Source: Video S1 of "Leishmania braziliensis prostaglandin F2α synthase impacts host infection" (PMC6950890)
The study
The authors examine prostaglandin F2α synthase (PGF2S), an enzyme of the parasite Leishmania braziliensis: its expression, its location and its possible role when the parasite infects mouse macrophages.

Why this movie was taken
To follow the enzyme live during infection in vitro. Mouse bone marrow-derived macrophages were exposed for 2 h to late-stationary-phase promastigotes (the flagellated form) of line Lb[mChPGF2S], which carries PGF2S fused to mCherry, integrated at the ribosomal locus. Cultures were washed three times and filmed at 33 °C and 5% CO2 for up to 48 h. Single panel, fluorescence only: mCherry, shown in cyan pseudocolour, reports the fusion protein. The macrophages carry no marker of their own. By their captions, Video S2 is a fluorescence and bright-field merge for this line, and Video S3 shows the control line expressing mCherry alone. No clock or scale bar is printed; the frame interval and the exact times of the first and last frames are not given.

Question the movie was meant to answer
Where is the PGF2S fusion signal in the infected culture, and does its distribution change over time?

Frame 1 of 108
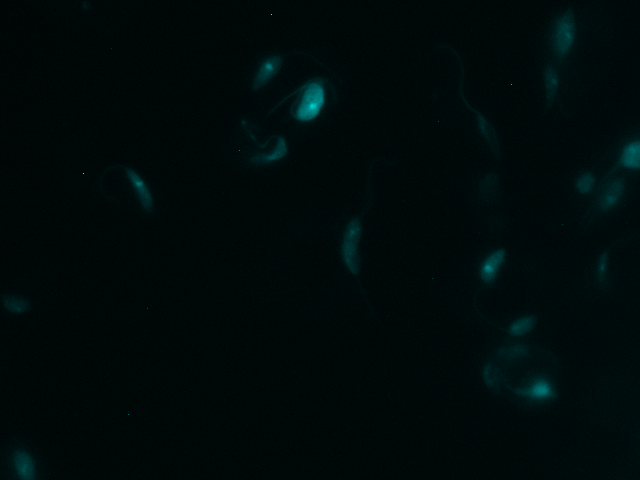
Leishmania promastigotes normally attach to macrophages, are phagocytosed, and then, inside an acidifying phagolysosome, round up and shorten their flagellum to become amastigotes. PGF2S is an aldo-keto reductase that uses NADPH to convert prostaglandin H2 to PGF2α, a lipid signal that could act on the host. The movie asks whether the enzyme stays in the parasites or changes place as infection proceeds. Because the fusion is expressed from the ribosomal locus, its level need not follow the native gene's regulation.

Here the fusion lies within the parasites: it fills their cell bodies diffusely, suggesting a largely cytosolic pool, and extends faintly along several flagella. Many bodies also hold one brighter spot, often toward the flagellar end. It might lie near the flagellar pocket or in an endolysosomal compartment, but without an organelle marker I cannot tell.

Most parasites still look like promastigotes, slender with long flagella. The hosts are dark in fluorescence, but the bright-field merge of this same field (Video S2) shows nearly every parasite within a macrophage's outline, often beside its nucleus. Most therefore seem taken up already, although a flat image cannot separate inside from on top. The brightest, plump parasite lies where two macrophages touch. The curved group at lower right is folded within one rounded host. In the right-hand host, one body is already round with no visible flagellum of its own.

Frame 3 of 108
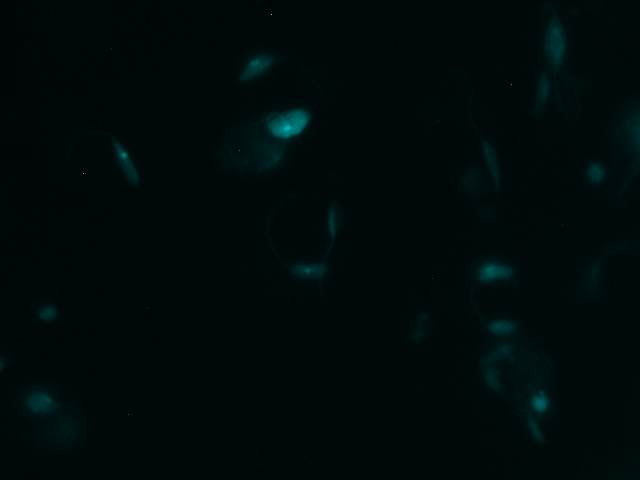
The parasites keep moving, but within their macrophages: PGF2S-mCherry stays in bodies and flagella as hosts change shape and parasites slide past host nuclei. A slender promastigote keeps its bright spot as it moves, so the spot is probably a lasting compartment rather than a passing aggregate.

The central promastigote becomes broad, with two thin processes from one end, and then two narrower bodies lie there. In bright field both lie in one flat, vacuole-rich macrophage, hugging its nucleus. Two overlapping parasites separating would explain this. Longitudinal fission, which in promastigotes begins at the flagellar end, would look similar.

The brightest, plump parasite was at the contact between two macrophages and now sits at one end of the smaller one, beside the crescent-shaped neighbour already there. It might have been drawn into that cell or simply carried by its movement. Its flagellum is looped tightly against its body, so it shows no clear progress toward an amastigote. The wider arc nearby belongs to the spotted promastigote in the upper macrophage. The haze beside the plump parasite fills the smaller host's outline. Blurred light from the bright parasite, host autofluorescence or released fusion could each produce it. The lower-right parasites rearrange inside their single rounded host.

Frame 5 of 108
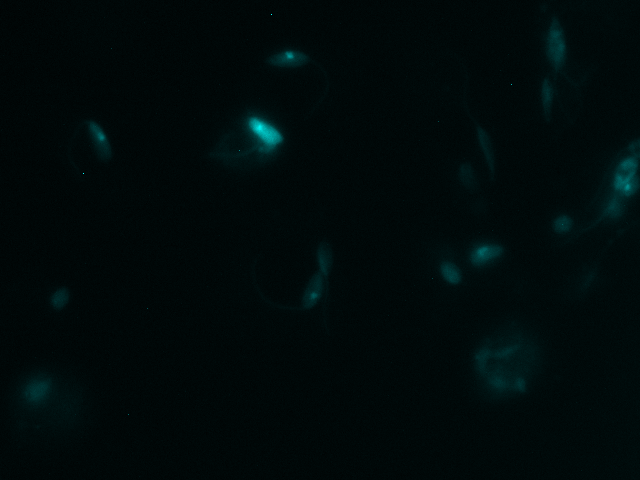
PGF2S-mCherry remains mainly in the parasites while their macrophages round up and move. The slender promastigote keeps its bright spot while its flagellum curls back alongside its body, again suggesting a lasting compartment.

The central pair comes together end to end beside the nucleus of the macrophage they share. The thin process that seemed to join them now looks more like the upper parasite's flagellum, since it runs on past the lower cell. That weakens the case for fission, although recently separated sisters remain possible.

The host of the plump parasite becomes round and refractile in bright field, which means it has pulled up from the dish. The parasite turns with it and looks narrower and brighter, probably because its flattened body is seen more edge-on, so its earlier breadth was not progress toward an amastigote.

The lower-right host also rounds up, so its folded parasites overlap in a tall cell and blur into one rounded patch. At the right, one migrating macrophage carries in a group of bright bodies with long flagella, together with a round body that shows none of its own. Several parasites at different stages or in different condition can therefore share a host.

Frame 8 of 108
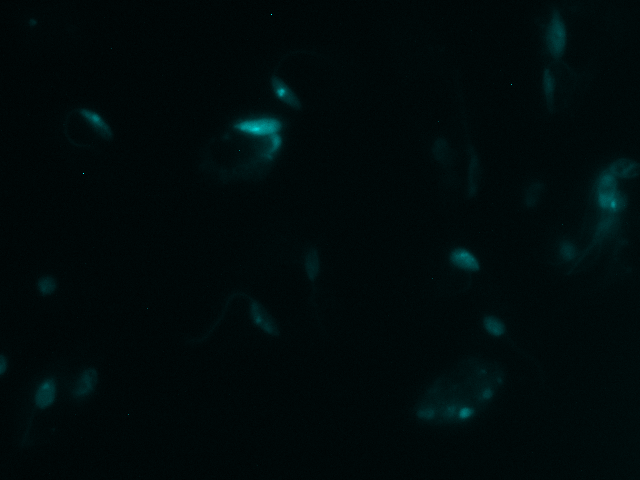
The lower-right parasites appear to be breaking up inside their host. That macrophage, rounded for several frames, spreads out again, and the long folded bands give way to several small, compact bodies in granular signal. Spreading alone should have brought intact promastigotes back into focus, but no slender body or flagellum returns there, so fragmentation into host vesicles is the likelier reading. The fainter grain between them could be finer debris, released fusion or host autofluorescence.

The central pair moves apart to opposite sides of one host nucleus, each with its own flagellum, so these are two separate parasites in a single macrophage and fission has little support.

The brightest parasite turns to show a spindle-shaped body beside a second, hooked one. Both lie in the same small macrophage, whose outline the faint oval below them fills. The spotted promastigote is in the neighbouring, larger macrophage and reorients with its spot still toward the flagellar end.

At the right, several parasites crowd one side of their host, and their flagella run together along its length, roughly ahead of its movement.

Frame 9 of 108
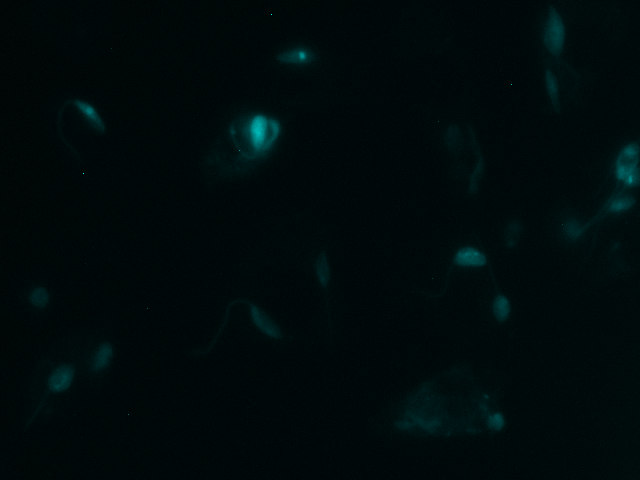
The lower-right macrophage keeps spreading, and signal now fills its cytoplasm. Its patch becomes a broader dome with a flat base, weak and granular throughout, with one clear body left at the edge; bright field shows the same spread cell. Breakdown of the parasites would fit, leaving fluorescent remnants in many small vesicles, although bodies leaving focus could add to the change. PGF2S or mCherry freed into host cytosol cannot be told from fine debris at this resolution.

The brightest parasite stands between curved bodies or flagella within the rounded outline of its macrophage, as if folded inside one host, though overlapping parasites could look the same.

The two plump parasites share one macrophage. The lower one has turned, and its flagellum probably reaches its neighbour; a division bridge is unlikely, because it showed a free flagellum just before. The spotted promastigote shifts within its own host with its spot intact.

The right-hand parasites move outward with their host, their straight flagella now behind them, so flagellar direction does not predict travel.

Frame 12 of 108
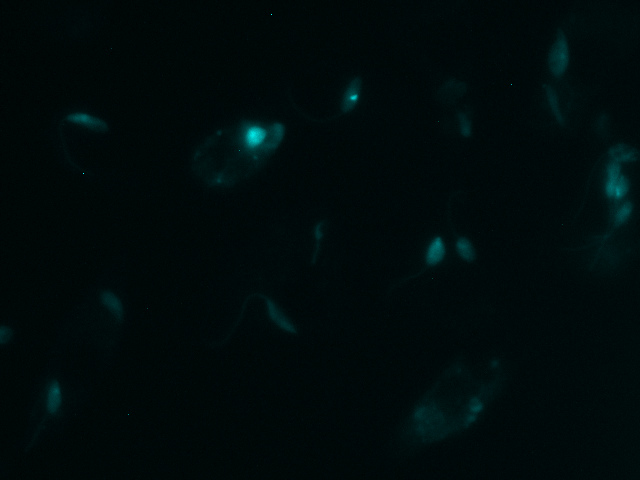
The small macrophage around the brightest parasite now shows itself in fluorescence: a dim, granular rim with a few small spots opens into a long oval around a darker interior, and bright field shows the same cell lengthening. The parasite stays at one end beside its neighbour. The lower-right host has the same grainy cytoplasm and dark centre and narrows from a dome to a slanted oval as it changes shape. In both, bright field places a nucleus in the dark part. The grain could be debris in vesicles, released fusion or autofluorescence, so PGF2S export remains unproven.

In the central macrophage the two parasites begin to differ. The lower one stays slender with a long flagellum. The upper one kinks and its flagellum thickens and shortens, which may be the start of its breakdown, although a change of angle is possible.

The brightest parasite looks compact now but was elongated just before, so an end-on view is likelier than conversion to an amastigote. The plump pair lie side by side in their shared host, each with its own flagellum pointing a different way, confirming separate cells. The spotted promastigote moves through its host, its spot still near the flagellar end.

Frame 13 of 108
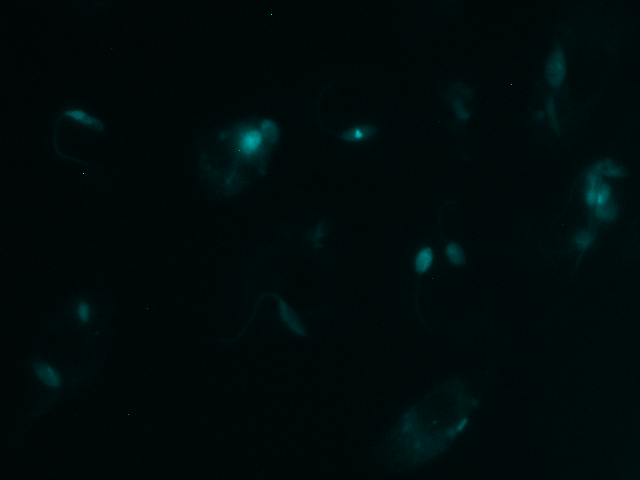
One promastigote appears to break up inside the central macrophage: the kinked upper body becomes an irregular, branched fragment, while its companion across the nucleus remains slender and flagellated. The different outcomes within one host make loss of that parasite likelier than a general focus change. The host's cytoplasm is also slightly brighter than in the opening frames, though still barely above background.

The host around the brightest parasite draws in from a long oval to a shorter, blurred one as the cell contracts. Its parasite and neighbour stay at the same end, and a thin streak now runs from it into the host; this could be a flagellum or a slender body. The lower-right host keeps its grainy cytoplasm and darker nucleus, and a short, sharp rod replaces the compact bodies on one side, perhaps vesicles in a row.

The right-hand cluster moves back inward. One body sits apart with its flagellum trailing, but bright field shows it in the same macrophage as the rest. The plump pair shift slightly together with their host, while one swings its flagellum. The spotted promastigote turns and shows its spot nearer mid-body, so a flagellar-pocket location is now less certain.

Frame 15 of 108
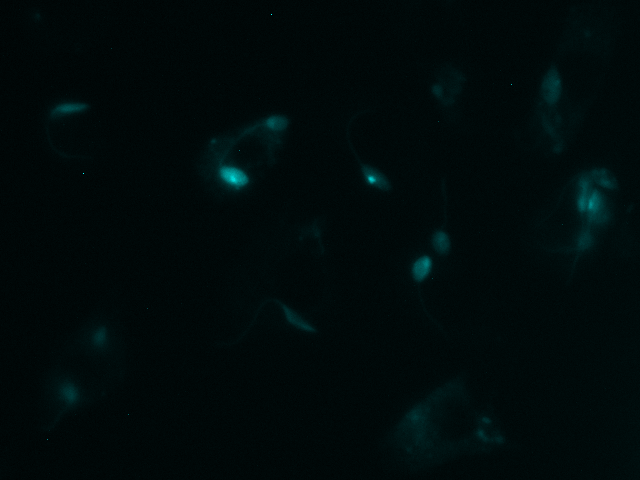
The brightest parasite moves across its macrophage. It slides away from its neighbour, looks elongated midway where it passes over or beside the nucleus, and ends at the opposite side of the host as a sharp oval with a bright spot. Bright field places the host nucleus in the dark centre, so a roomy vacuole is not needed to explain the space; the parasite may move actively or be carried round the nucleus by the host. A flagellum now arcs between the two bodies, though I cannot tell whose it is.

In the lower-right host, the rod breaks up into several small bodies gathered at one tip, so it was probably not one parasite edge-on. Aligned vesicles or parasite remnants fit better, still without proving PGF2S export.

In the central macrophage the irregular fragment fades further while the second promastigote keeps its shape, so loss of one parasite at a time still fits.

The two lower-left parasites shift together by similar amounts, and bright field shows both in one elongated macrophage, one on either side of its nucleus. The spotted promastigote again shows its spot in the flagellar half, so that location regains some support.

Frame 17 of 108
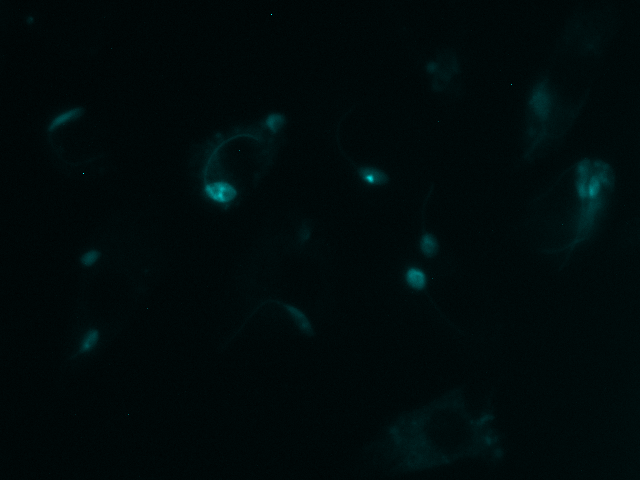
The brightest parasite appears to own the arched flagellum I could not assign earlier. It springs from that parasite's end, follows the edge of the dark host nucleus, and its visible tip stops short of the upper neighbour. A long flagellum wrapped round the nucleus fits a promastigote inside the macrophage, though one lying on the surface could look similar. It has clearly not shortened, so this cell is not yet an amastigote. PGF2S-mCherry in its body now resolves into bright streaks around darker gaps, perhaps cytosol around the nucleus or vacuoles. Sharper focus could reveal this without any redistribution.

The lower-left parasites travel a long way in the same direction because one migrating macrophage carries them, as bright field shows; they move farther apart as that host stretches.

In the lower-right host, grainy signal surrounds a rounder dark area, the nucleus. In the central macrophage only a small, dim fragment of one parasite is left, and the cytoplasm around the nucleus is about twice as bright as in the opening frames. The rise follows that parasite's breakup, so parasite material spreading into the host is possible, although the signal is weak and its identity unknown. The spotted promastigote keeps its spot in the flagellar half.

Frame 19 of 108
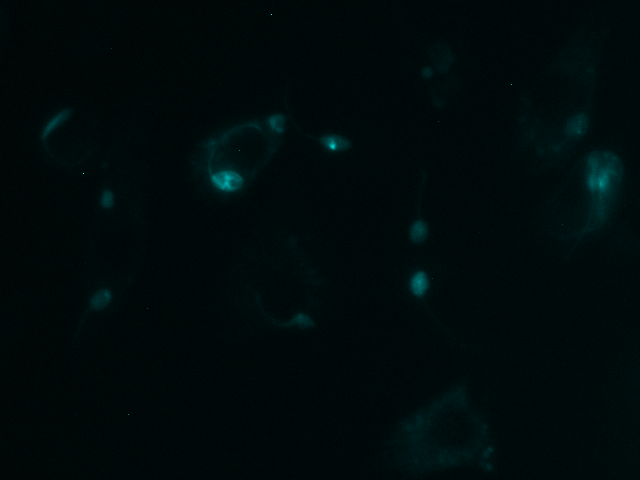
A second promastigote now starts to fail in the central macrophage. Its flagellum swings from arching away to curving along the dark host nucleus, its body becomes shorter and uneven, and small spots appear around it. A turn could shorten the body, but the new spots, and the earlier breakup of its companion in the same cell, make breakdown at least as likely.

The two lower-left parasites move on together and farther apart as their macrophage stretches into a long, narrow cell; in bright field one lies on each side of its nucleus. The lower one's flagellum points outward, along the host's tapering rear.

The spotted promastigote advances flagellum first, spot intact. It stays within the outline of the large macrophage above, so it moves through or with its host rather than swimming free.

The brightest parasite keeps its streaks and curved flagellum while its host's outline tightens. The plump pair separate within their shared host, flagella pointing oppositely. The fusion still marks mainly parasite bodies and flagella, while the hosts' weak signal remains of uncertain origin.

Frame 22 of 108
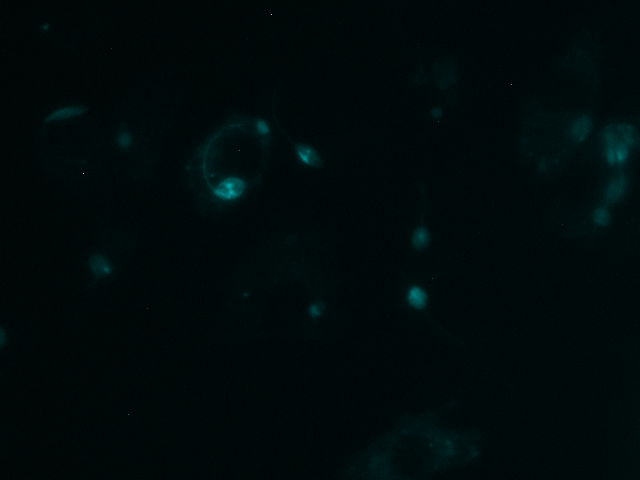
The second parasite in the central macrophage breaks down. Its flagellum is lost, its body becomes small and notched, and separate dots appear on both sides of the nucleus. As this happens the host's cytoplasm brightens further, to about two to three times its starting level, and the nucleus stays dark. The cell is flat in bright field throughout, so thickness or blurred parasite light does not easily explain the rise. Parasite contents spreading into host cytoplasm or fine vesicles would. mCherry can be cut from a fusion partner in lysosomes (PMC3931630), so this glow need not be intact PGF2S.

In the spotted promastigote, the compact spot opens step by step into streaks while its flagellum stays long. It is probably one view of an elongated structure, or of cytosol packed around dark organelles, as the cell rolls; true PGF2S redistribution is also possible.

The two lower-left parasites separate further because their single macrophage has stretched, with its dark nucleus between two faintly lit parts. The right-hand cluster unfolds into distinct bodies, without evidence of replication. The brightest parasite keeps its streaks and full-length flagellum inside a rounder host, still not an amastigote.

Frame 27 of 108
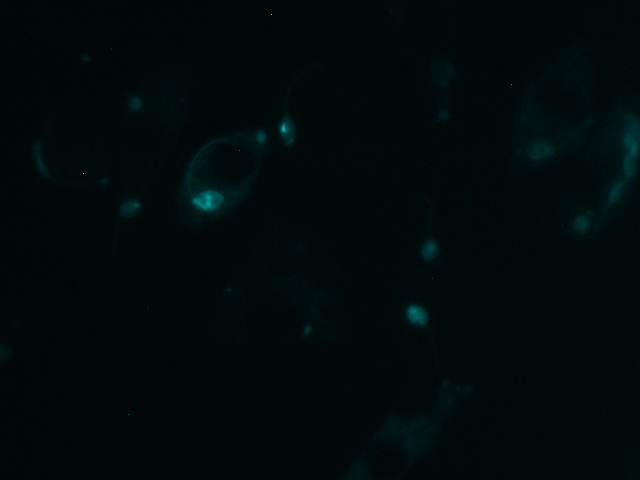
Parasites and hosts keep shifting, and most surviving promastigotes keep their long flagella. The lower-right host draws out into a narrow process carrying small bright granules to its tip, as vesicles or debris in host cytoplasm would travel. The tip nears the lower plump parasite's flagellum, but that parasite is already within another macrophage, whose own extension touches the process. This is contact between two macrophages, so capture by the flagellum is not a good reading.

In the spotted promastigote, the streaks merge into one lengthwise bar and then a compact spot in the flagellar half. This reversal favours an elongated structure seen from changing angles over lasting PGF2S redistribution.

In the central macrophage the remnants stay small even when sharply focused, and the nucleus-sparing cytoplasmic glow persists, which supports breakdown over defocus. Around the brightest parasite, the host lengthens while the long flagellum still follows its nucleus. At the far left, another slender promastigote slides and bends around the nucleus of its rounded macrophage, and its flagellum ends in a small spot.

The two parasites I called lower-left sit on either side of one macrophage's nucleus and move with it.

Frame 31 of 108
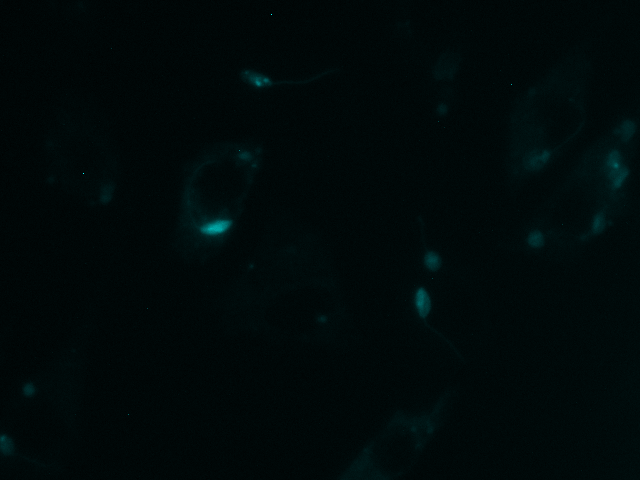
A third promastigote breaks down, and quickly. At the far left, the slender parasite bent around its host's nucleus still has its body and flagellum at frame 28; by frame 29 it is an irregular clump with a separate spot, and by frame 31 a few fragments. In bright field the macrophage keeps its shape and nucleus, so the parasite fails while its host remains whole. Digestion after phagosome maturation would fit, but no vacuole marker shows it.

The two travelling parasites are carried toward the lower left by one macrophage, which extends its front and retracts into a long, thin rear.

The spotted promastigote swings its body around while its flagellar tip hardly moves, still within its large macrophage, so the tip may be held by a vacuole wall or host structure. Its spot becomes a bar and then several spots as it turns, again favouring changing views over redistribution.

The lower-right host draws back its granular process. The brightest parasite turns into a narrow spindle against the host nucleus; its flagellum dims, but gradual defocus could explain that. Its neighbour breaks into faint fragments in the same host. At right, several parasites are spread through an oval host. PGF2S-mCherry is brightest in parasites, while hosts of broken ones keep a weak cytoplasmic glow.

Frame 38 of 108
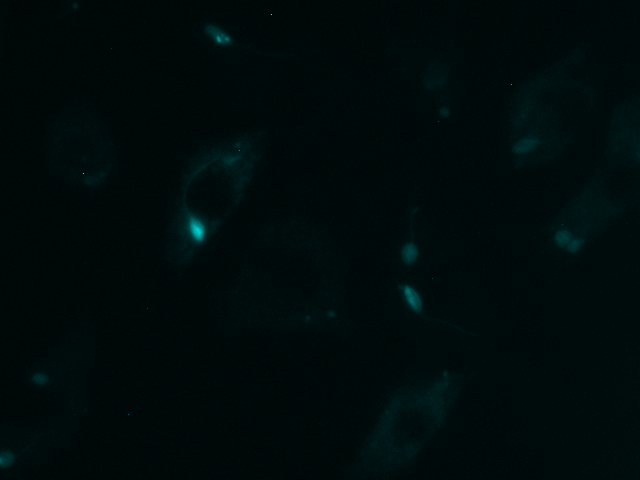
The brightest parasite slides along the edge of its host's nucleus, then swings steeply in the last step. A thin line again follows that edge, probably its flagellum, so the earlier dimming was likely defocus rather than shortening. Bright field shows the nucleus, with its nucleoli, filling the dark oval, so the parasite is wedged beside it.

At the far left the fragments of the broken promastigote dwindle while the cytoplasm of its rounded macrophage becomes somewhat brighter around a dark nucleus. As in the central macrophage, the host's glow rises after a parasite is lost; the cell's rounded shape could add to it.

The lower-right host reaches out and pulls back before its body advances, becoming an oval around a dark nucleus, as a crawling macrophage would. At lower centre, no parasite body returns and two separate dots converge at one side, fitting remnants in moving host vesicles. The touching pair at right came together from separate positions in one host, so it is not a dividing cell, and signal there now fills more of the host's cytoplasm.

The spotted promastigote travels body first through its host and its flagellar tip moves too, so my idea of fixed tip attachment weakens. PGF2S-mCherry is still brightest in parasites.

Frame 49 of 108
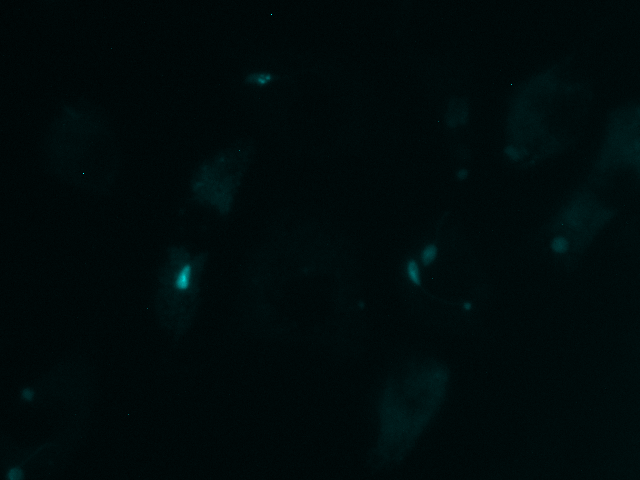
The macrophage holding the brightest parasite stretches until its nucleus fills the cell's width. The fluorescent cytoplasm therefore divides into an upper and a lower part with a dark gap between them. Bright field shows one cell with one nucleus throughout, so it is neither two cells parting nor a division.

The parasite stays in the lower part. Its long flagellum first arches clearly along the nucleus, then becomes beaded and is lost by frame 49. Beading suggests the flagellum is breaking up or being taken apart, although partial defocus is possible. The parasite's body is also narrower than when it lay flat.

The plump pair draw together side by side in their shared macrophage, and a small spot now persists at the end of the lower one's flagellum: perhaps its curled tip, or the start of fragmentation. At right, one of the touching bodies dims away, leaving a round one without a visible flagellum, a possible amastigote. In the host beside it, another parasite body breaks into fainter pieces late on. The lower-centre dots do not stay together, fitting independent vesicles. PGF2S-mCherry is brightest in remaining parasites, with a diffuse glow in hosts that have lost others.

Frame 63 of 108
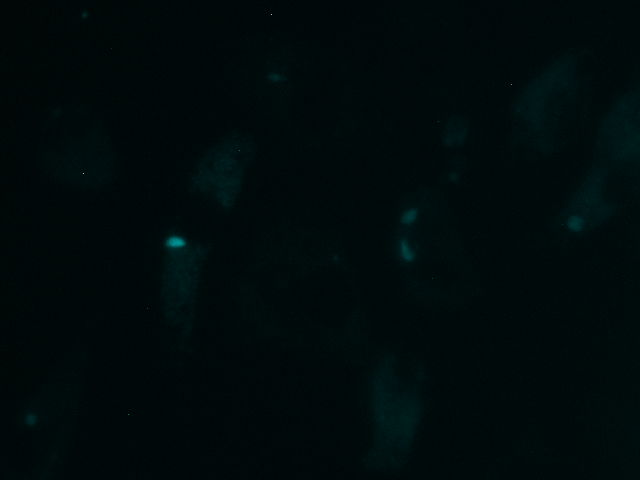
The lower plump parasite may be shortening its flagellum, either as a step toward the amastigote or because the flagellum is breaking down. Its tip spot comes steadily closer to the body and then merges with it in a bent, uneven shape, which makes attached debris less likely than a curled or retracting tip. Coiling against the body remains possible. Its neighbour also loses its visible flagellum early in this interval, but both bodies stay elongated. The faint rounded area beside them is the macrophage they share, with its dark nucleus. At right, the round body still shows no flagellum, consistent with an amastigote.

The brightest parasite moves to the edge of the lower part of its host, turning repeatedly, and stops beside the nucleus. Both lit parts curve around that nucleus, and a thin, beaded arc briefly links them; this could be a strip of cytoplasm past the nucleus or the parasite's flagellum. The parasite is markedly dimmer and smaller than when its flagellum was long, while the round body at right has hardly dimmed, so bleaching alone is a poor explanation.

The spotted promastigote loses its internal spots, then dims and becomes smaller. Degradation is possible, but so is defocus. Its host has not yet clearly brightened.

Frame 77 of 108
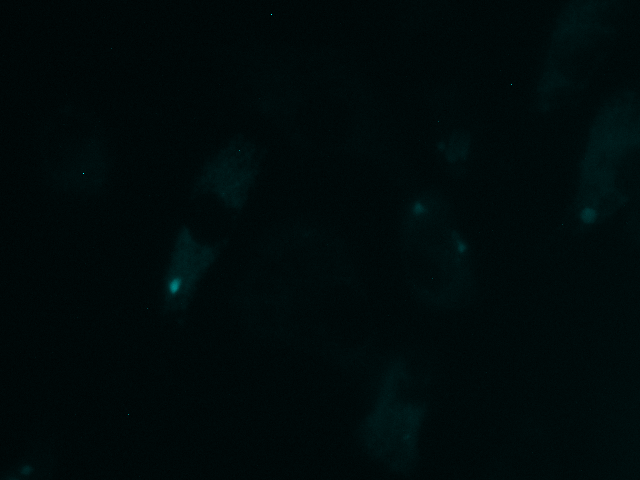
The brightest parasite now looks closer to an amastigote. It slides down the lower part of its host, then lies within the granular cytoplasm as a small, compact oval with no visible flagellum; its length has fallen by about 40% since frame 33. Rounding up would do this, but so would slow destruction, because its total signal falls about threefold over the same time. The dark oval between the two lit parts of the host is its single nucleus.

The plump pair share a macrophage. The lower body shortens, crosses that cell and ends on the far side, leaving two small bodies at opposite edges of a nucleus. Rounding up or partial digestion could shrink them; a changing angle could add to it. As they shrink, the host's cytoplasm becomes about twice as bright as before.

The spotted promastigote fades away in steps, which could be killing or defocus. Its host, until now close to background, becomes faintly visible around a dark nucleus, which favours breakdown. Hosts therefore do brighten as their parasites disappear, consistent with parasite-derived signal spreading into them, though the intact fusion, freed mCherry and host autofluorescence cannot be separated here.

At right, the round body still rides its host's tip without a flagellum, unchanged in size.

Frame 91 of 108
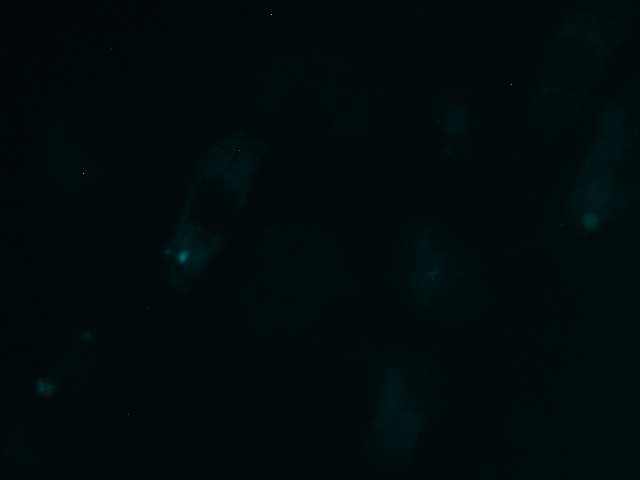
The brightest parasite stays compact in its macrophage's granular cytoplasm, with no visible flagellum, as it shifts and turns. It is amastigote-like in shape but still losing signal. The host's lit cytoplasm closes around its nucleus on both sides as the cell broadens. A small spot appears beside the parasite late on, then on its other side; a moving vesicle or fragment is likelier than equal division, since it is much smaller.

The plump pair dim early and vanish, leaving only a transient spot and faint streak. Their macrophage's cytoplasm brightens further as they go, with a dark nucleus showing whenever the cell is in focus. The cell also rounds up in bright field, so greater thickness contributes, but material from the lost parasites is the simplest source. Whether it is intact PGF2S fusion or freed mCherry is not shown.

From the lower left, one macrophage moves inward carrying a multi-spotted round body and a smaller one, which draw apart and come together again. A thin curved filament runs beside them, probably a flagellum kept by one of them, so rounding of the body does not here mean the flagellum is gone. The round body at right is unchanged.

